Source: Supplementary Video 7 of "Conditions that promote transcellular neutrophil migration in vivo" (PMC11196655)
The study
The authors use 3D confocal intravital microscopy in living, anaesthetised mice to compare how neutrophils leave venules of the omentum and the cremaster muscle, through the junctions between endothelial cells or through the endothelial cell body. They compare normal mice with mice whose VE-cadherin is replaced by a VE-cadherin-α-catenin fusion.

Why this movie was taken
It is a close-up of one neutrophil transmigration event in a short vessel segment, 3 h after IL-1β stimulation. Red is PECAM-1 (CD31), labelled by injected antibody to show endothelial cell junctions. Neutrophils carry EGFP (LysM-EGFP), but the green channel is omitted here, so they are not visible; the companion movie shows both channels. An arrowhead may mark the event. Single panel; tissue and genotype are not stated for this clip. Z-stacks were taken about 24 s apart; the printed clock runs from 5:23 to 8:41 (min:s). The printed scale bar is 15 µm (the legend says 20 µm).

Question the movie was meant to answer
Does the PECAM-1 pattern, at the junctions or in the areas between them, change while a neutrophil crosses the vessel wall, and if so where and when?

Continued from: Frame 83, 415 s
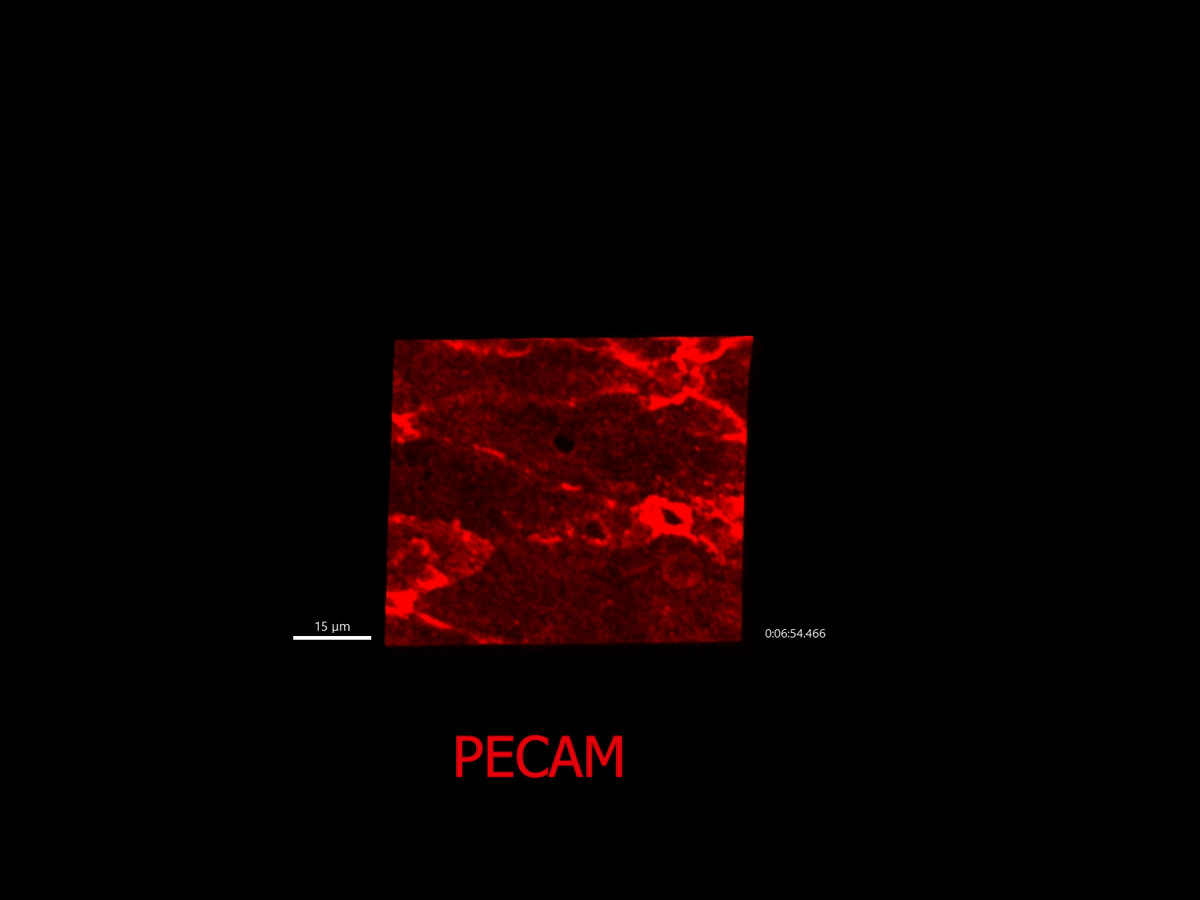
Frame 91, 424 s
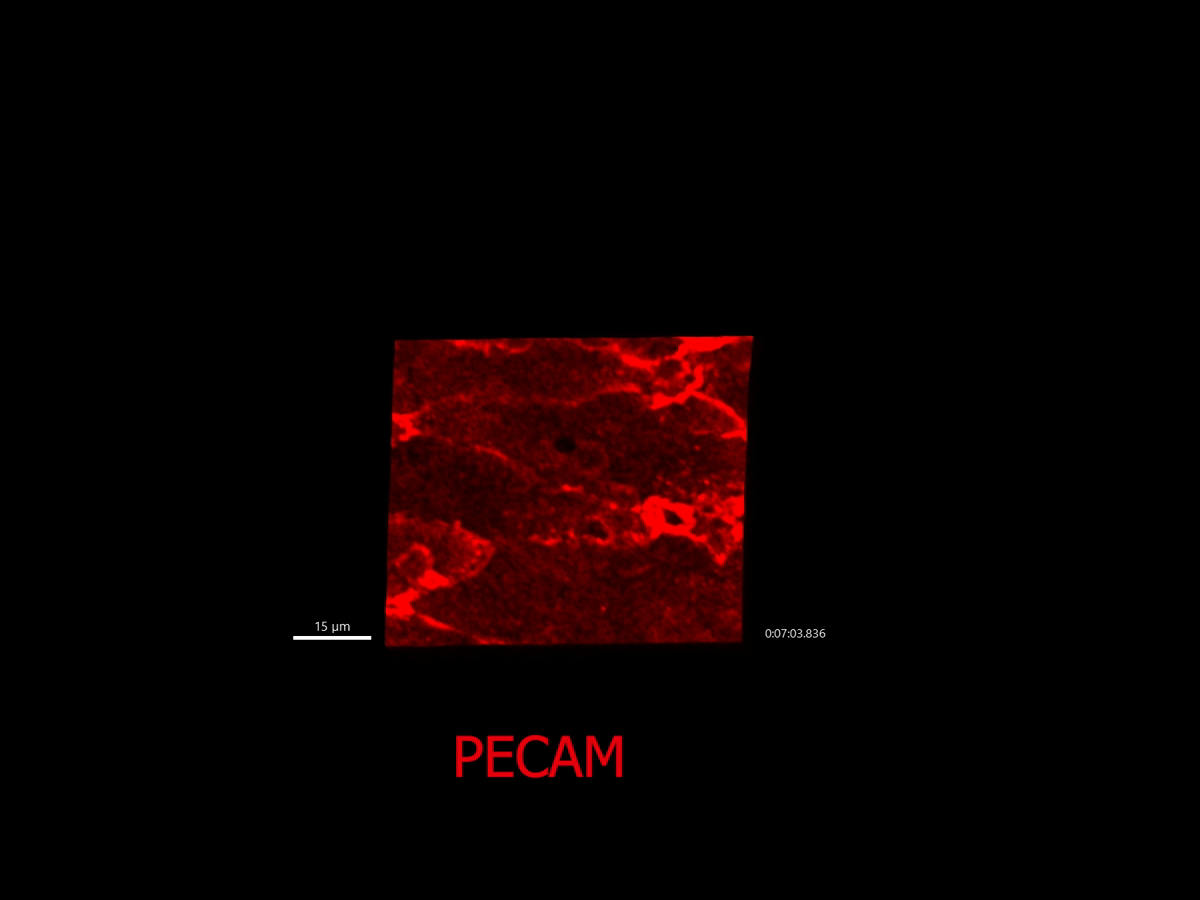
The endothelium is keeping the gap in the cell body open around a neutrophil. In this fresh stack, about 25 s after the last, the gap holds its place and its width of nearly 4 µm but is slightly flatter, so widening has slowed or stopped. EGFP still fills it in the companion view, where a second, much brighter neutrophil also lies close by. The long borders on either side show no matching opening, and the same flank of the gap stays brighter in PECAM-1.

A faint PECAM-1 arc, part of a circle about 6–7 µm across, has appeared right beside the gap. In the companion view it outlines a dim EGFP body touching the gap, so it probably marks endothelial membrane draped over the part of the neutrophil already through, although PECAM-1 on the neutrophil could contribute. Which side of the wall it lies on cannot be told.

The EGFP-free circle near the thick ring has vanished, as a passing cell or a focus change would produce. It lay almost 30 µm away and cannot be the neutrophil making this arc.

The spot by the patchy border persists with PECAM-1 around much of it, and the thick ring is stable, though the border leading from it now reaches a brighter corner.

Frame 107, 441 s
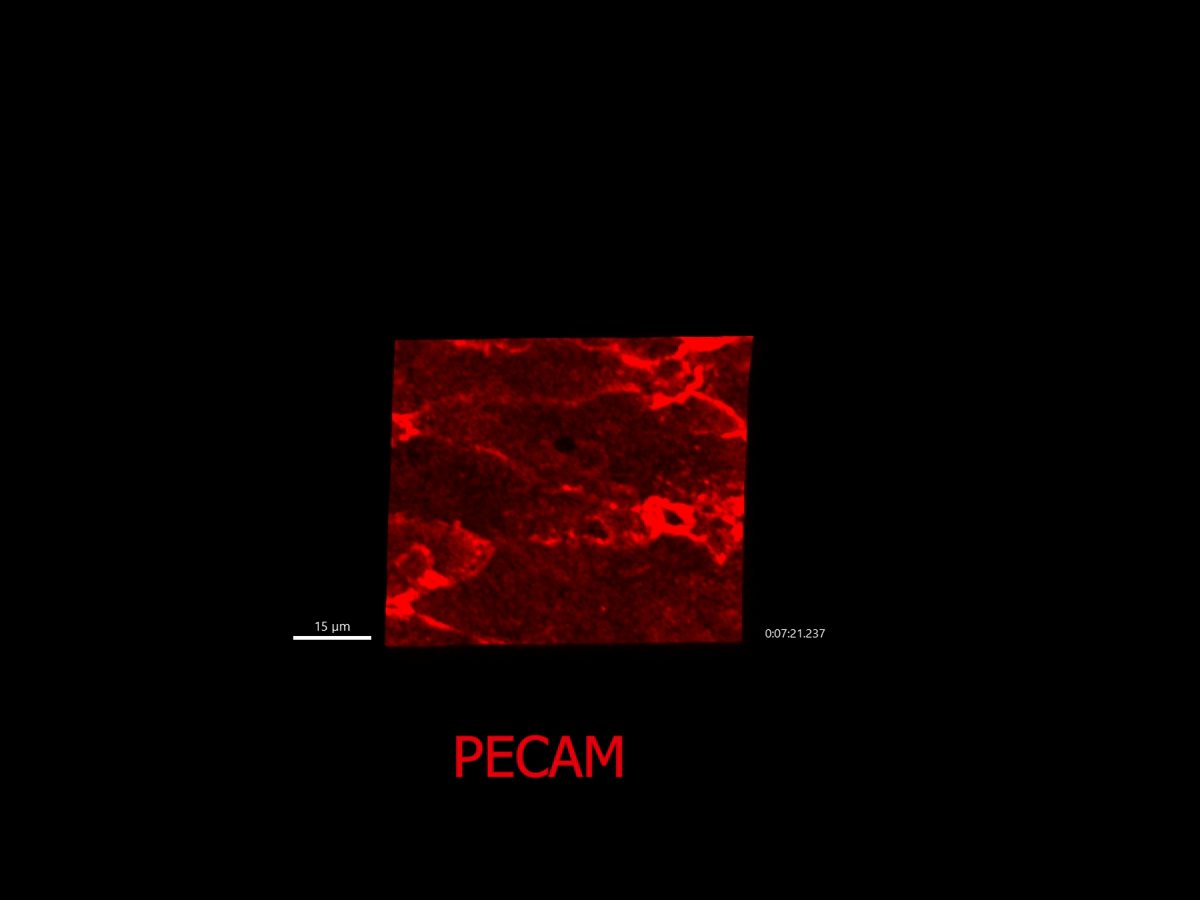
The endothelium gives no new sample over these 17 s. The gap in the cell body, the faint PECAM-1 arc beside it, the ringed spot by the patchy border and the thick junctional ring all match the 424 s view down to the grain over the cell bodies, so this is almost certainly that stack still on display.

The evidence for a transcellular pore therefore stays at three separate stacks, covering about 48 s from the small triangular spot to the slightly flattened gap. The arc still rests on one stack. If it is membrane or PECAM-1 around a crossing neutrophil, it should next change together with the gap, for instance growing as more of the cell body gets through while the opening narrows behind it. An arc that fades while the gap stays the same would make that link doubtful.

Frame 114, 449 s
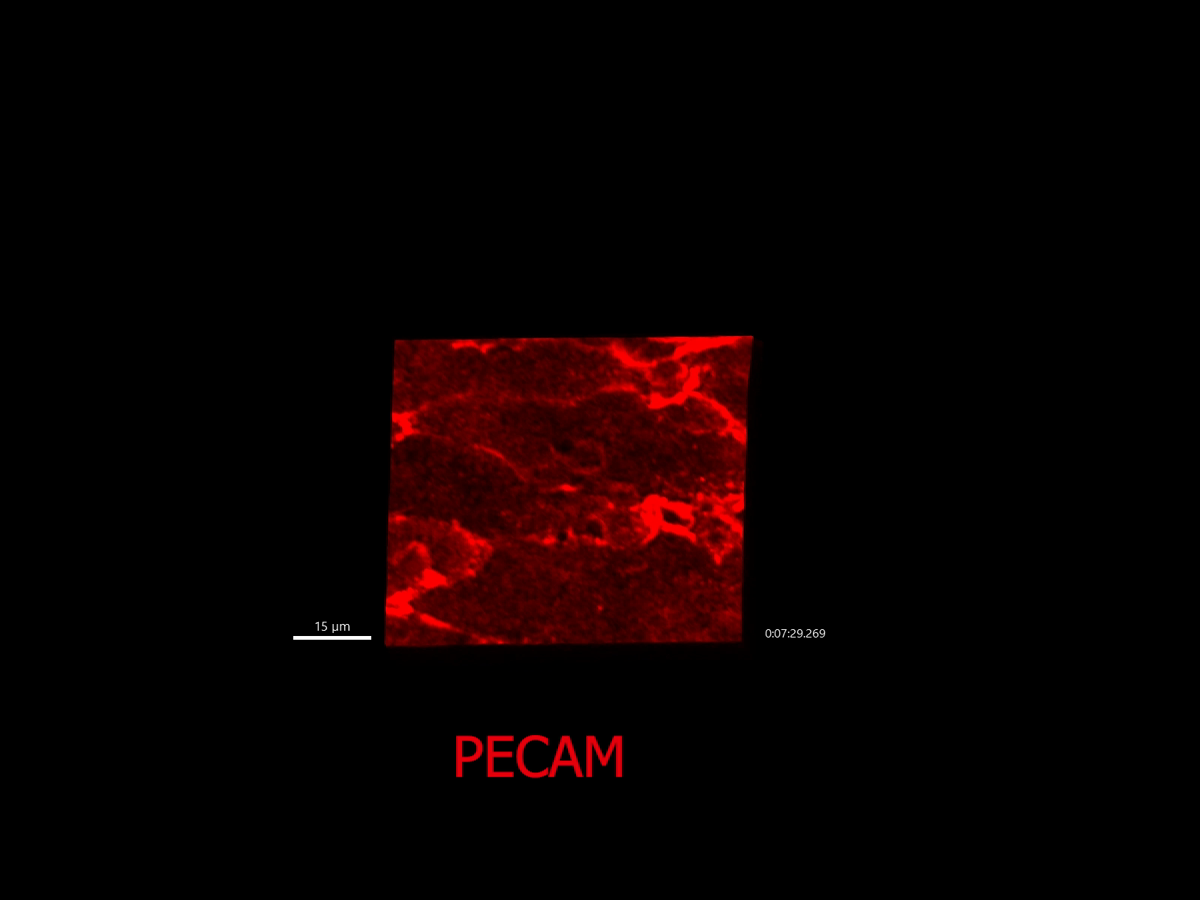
The endothelium is closing the pore behind a neutrophil that is mostly through the cell body. In this fresh stack, about 25 s after the last, the gap has narrowed from nearly 4 to roughly 2.5 µm and lost contrast as PECAM-1 signal returns across it. Meanwhile the faint arc has sharpened into most of a loop about 6–7 µm across, one end curving under the gap's edge, where the bright flank persists. In the companion view a dim EGFP body fills the loop while only a bright knob about 3 µm wide remains at the gap, as if a trailing part of the same cell were still held there. The gap and the loop therefore change together, as expected when the membrane reseals behind a cell. The long flanking borders remain unopened.

Elsewhere, a new dark spot about 1.5 µm wide interrupts the patchy border beside the persistent ringed spot, possibly a small junctional gap. The thick ring is remodelling too: its centre has lengthened, its far side has thinned and the border toward the bright corner is now interrupted, so it is less static than I had judged.

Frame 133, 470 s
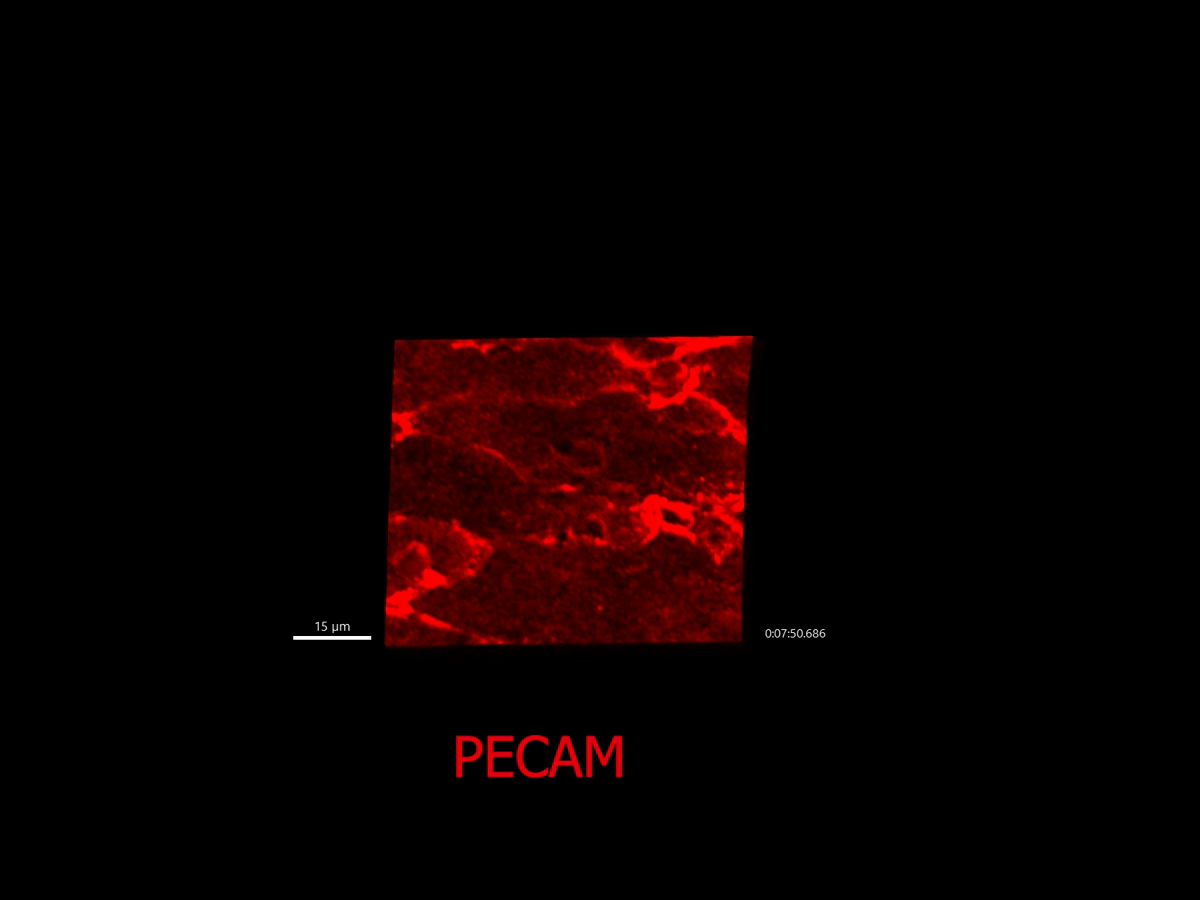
The endothelium gives no new sample over these 21 s. The narrowed gap in the cell body, the loop curving beside it, the dark spots at the patchy border and the lengthened junctional ring all match the 449 s view down to the grain over the cell bodies, so this is that stack still on display.

The narrowing of the gap therefore rests on a single stack, and its steady 2.5 µm width does not mean that resealing has stalled or that the neutrophil's trailing part is trapped. If the endothelial membrane is closing behind it, the next fresh stack should show PECAM-1 signal filling the gap, with the loop persisting, drifting or fading as the cell leaves the wall. A gap that widens again would instead suggest that the neutrophil had backed into the pore, or a focus change at 449 s. The new interruption in the patchy border and the thinned side of the ring likewise need a second stack before either counts as junction opening.

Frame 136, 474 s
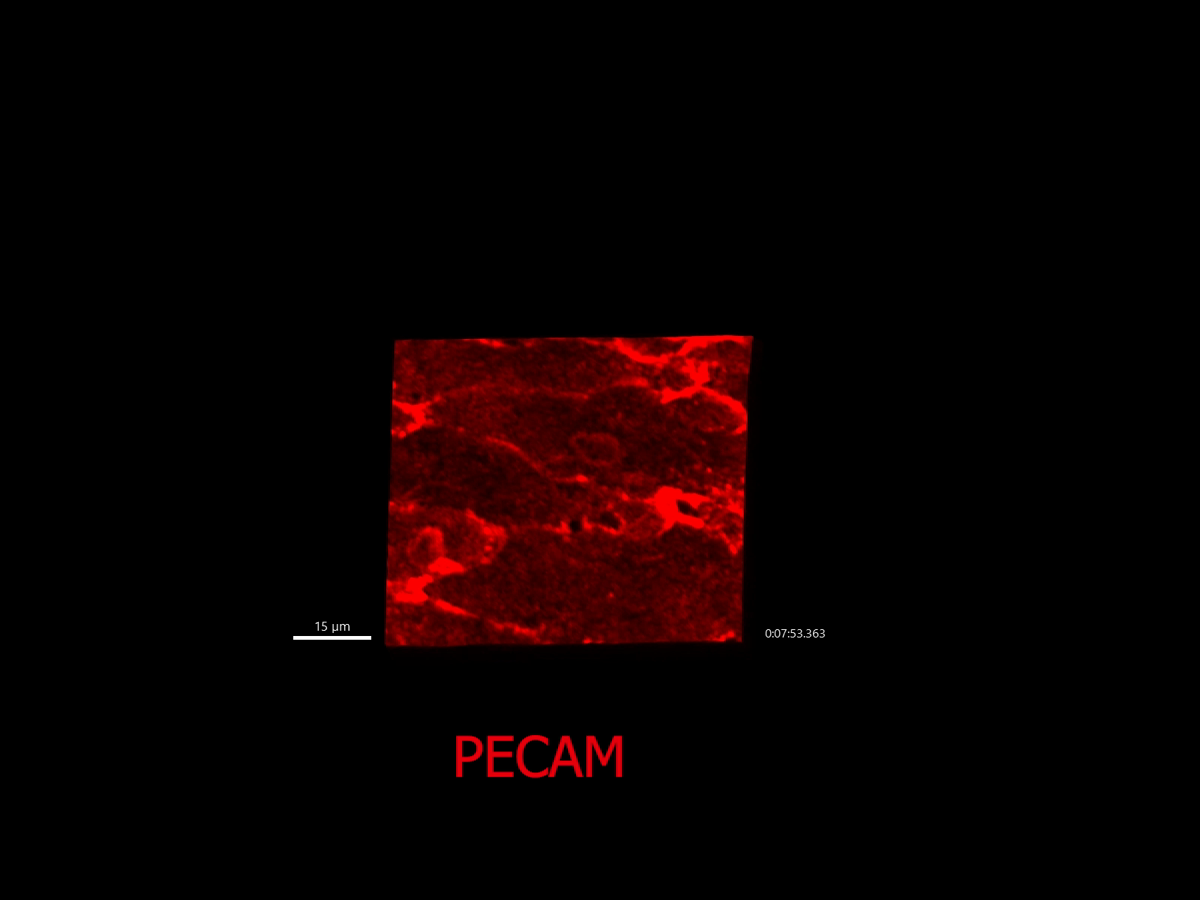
The endothelium has resealed the pore through the cell body. In this fresh stack, about 24 s after the last, and allowing for a whole-wall shift, PECAM-1 signal fills the place where the 2.5 µm gap was, and in the companion view the bright EGFP knob has left it. The partial loop has closed into a faint oval about 9 by 6 µm, and an EGFP body fits inside it. It therefore most likely marks endothelial membrane around the neutrophil that came through, still pressed against that cell. The clear gap lasted between about 75 and 125 s given the sampling, with no opening in the flanking borders. That is transcellular passage at close to the 2 min average reported for crossing cultured endothelium (PMC4737874).

The interruption in the patchy border has meanwhile passed its second-stack test: it is darker and wider, about 2 µm, with strong PECAM-1 on either side, as a small junctional pore would look. The ringed spot beside it has flattened along the border and holds almost no EGFP in the companion view, so no neutrophil fills it now. The thick ring's centre has lengthened and its far side now looks open.

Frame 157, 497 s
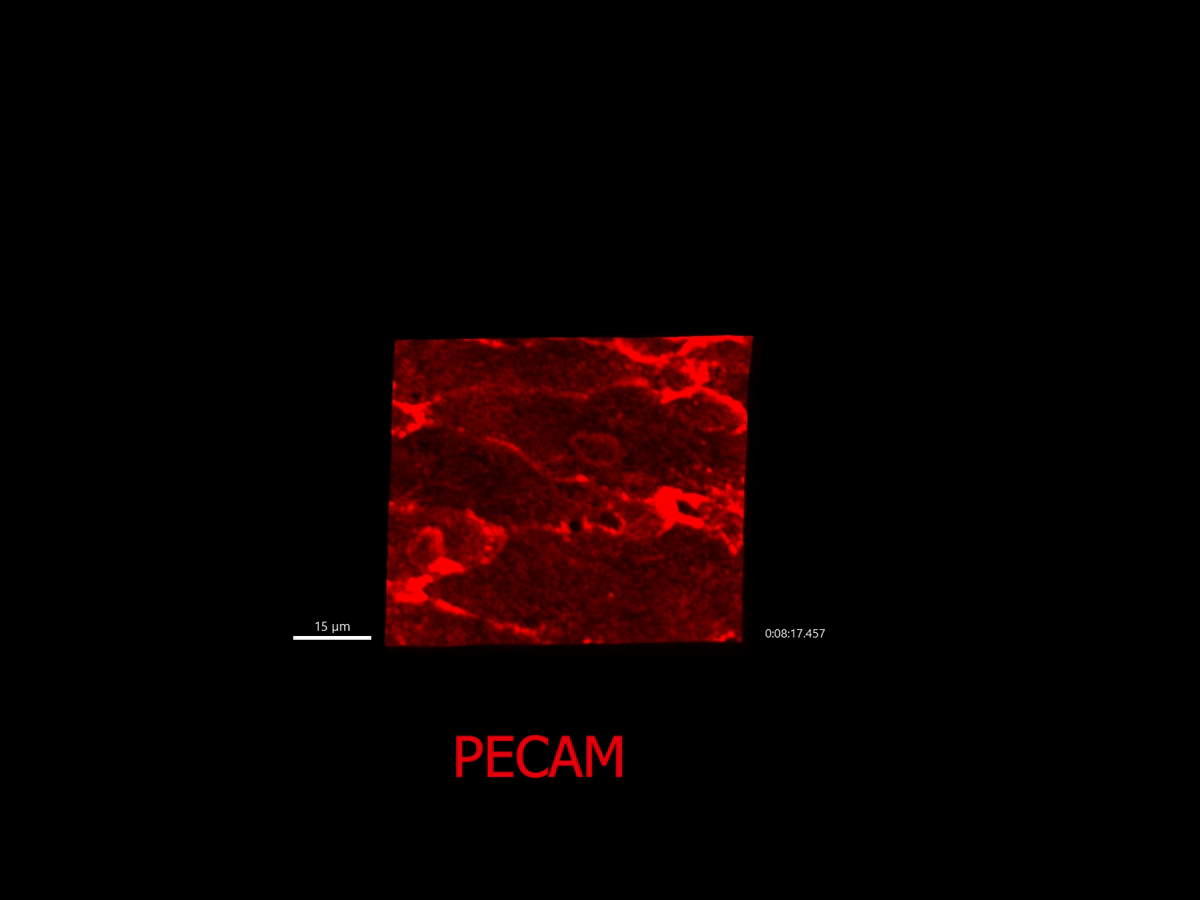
The endothelium gives no new sample over these 23 s. The filled-in cell body, the faint oval, the dark interruption in the patchy border and the open-sided junctional ring all match the 474 s view down to the grain, so this is that stack still on display.

Resealing of the pore therefore still rests on one stack, and the oval's steadiness does not show that the neutrophil has stopped beneath or on that cell. The clear gap's lifetime of 75–125 s also leaves out the faint 1 µm spot seen at the same place at 349 s. If that spot was the start, the opening lasted about 100–150 s.

If the endothelial membrane has truly closed, the next fresh stack should show continuous PECAM-1 signal there, while an oval that slides away or fades would suggest a neutrophil leaving the site. A dark centre returning in the same place would point to a focus change at 474 s instead.

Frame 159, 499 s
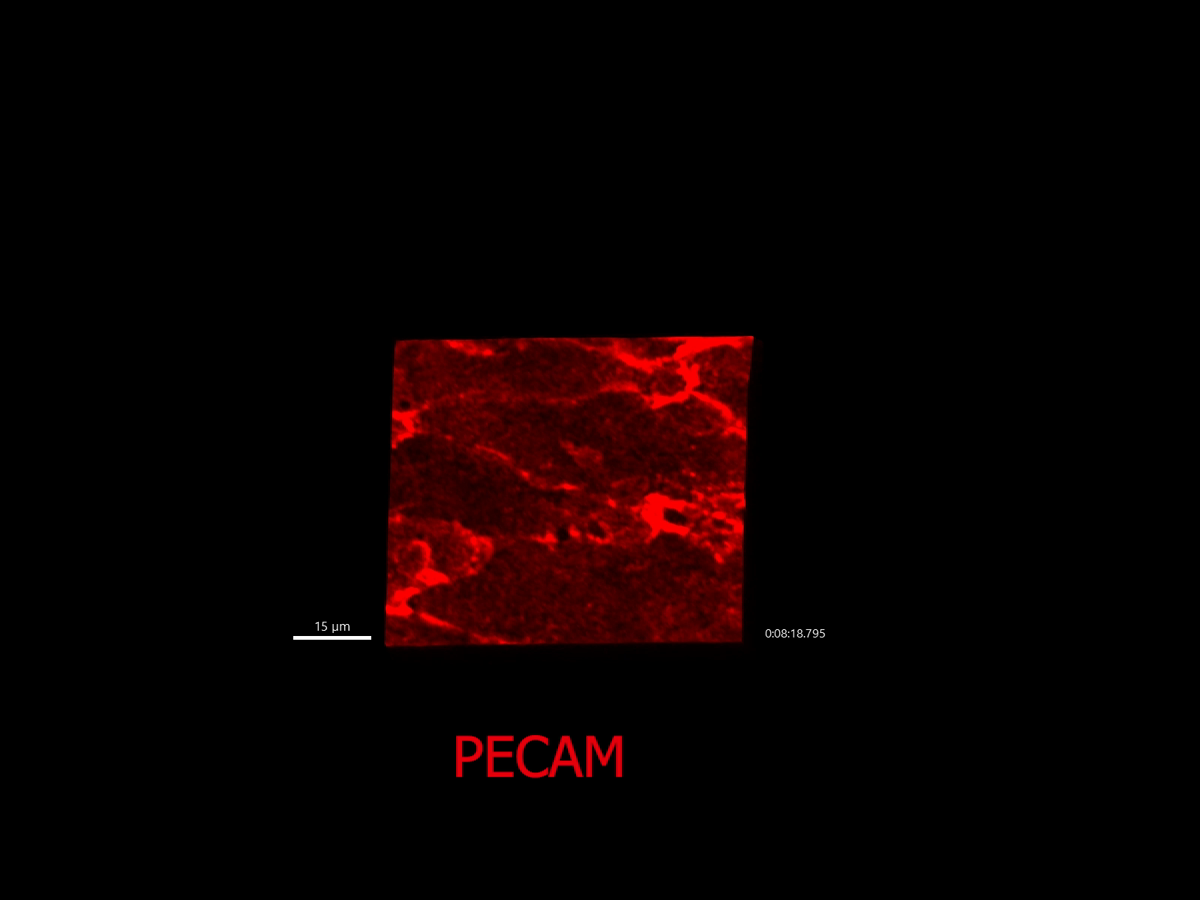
The endothelium has kept the pore site sealed in a second fresh stack, about 25 s after the last. Allowing for another whole-wall shift, no dark centre has returned in the cell body, which makes a focus error at 474 s less likely. In the companion view EGFP is now absent from the pore site.

The oval beside the site has collapsed from about 9 by 6 µm to a filled patch roughly 6 by 4 µm with a short strand next to it. EGFP no longer fills an oval there, and a neutrophil only borders the patch on one side. The endothelial membrane is probably flattening as the neutrophil that came through moves off, but which nearby cell it is cannot be told, and a new depth could contribute.

The border flanking the site on the patchy-border side has become brighter and more continuous, as if its junctional PECAM-1 were strengthening rather than opening. The small opening in the patchy border persists at about 2.2 µm, flanked by strong PECAM-1, and the ringed spot beside it remains. The thick ring is still open-sided and its centre has enlarged further.

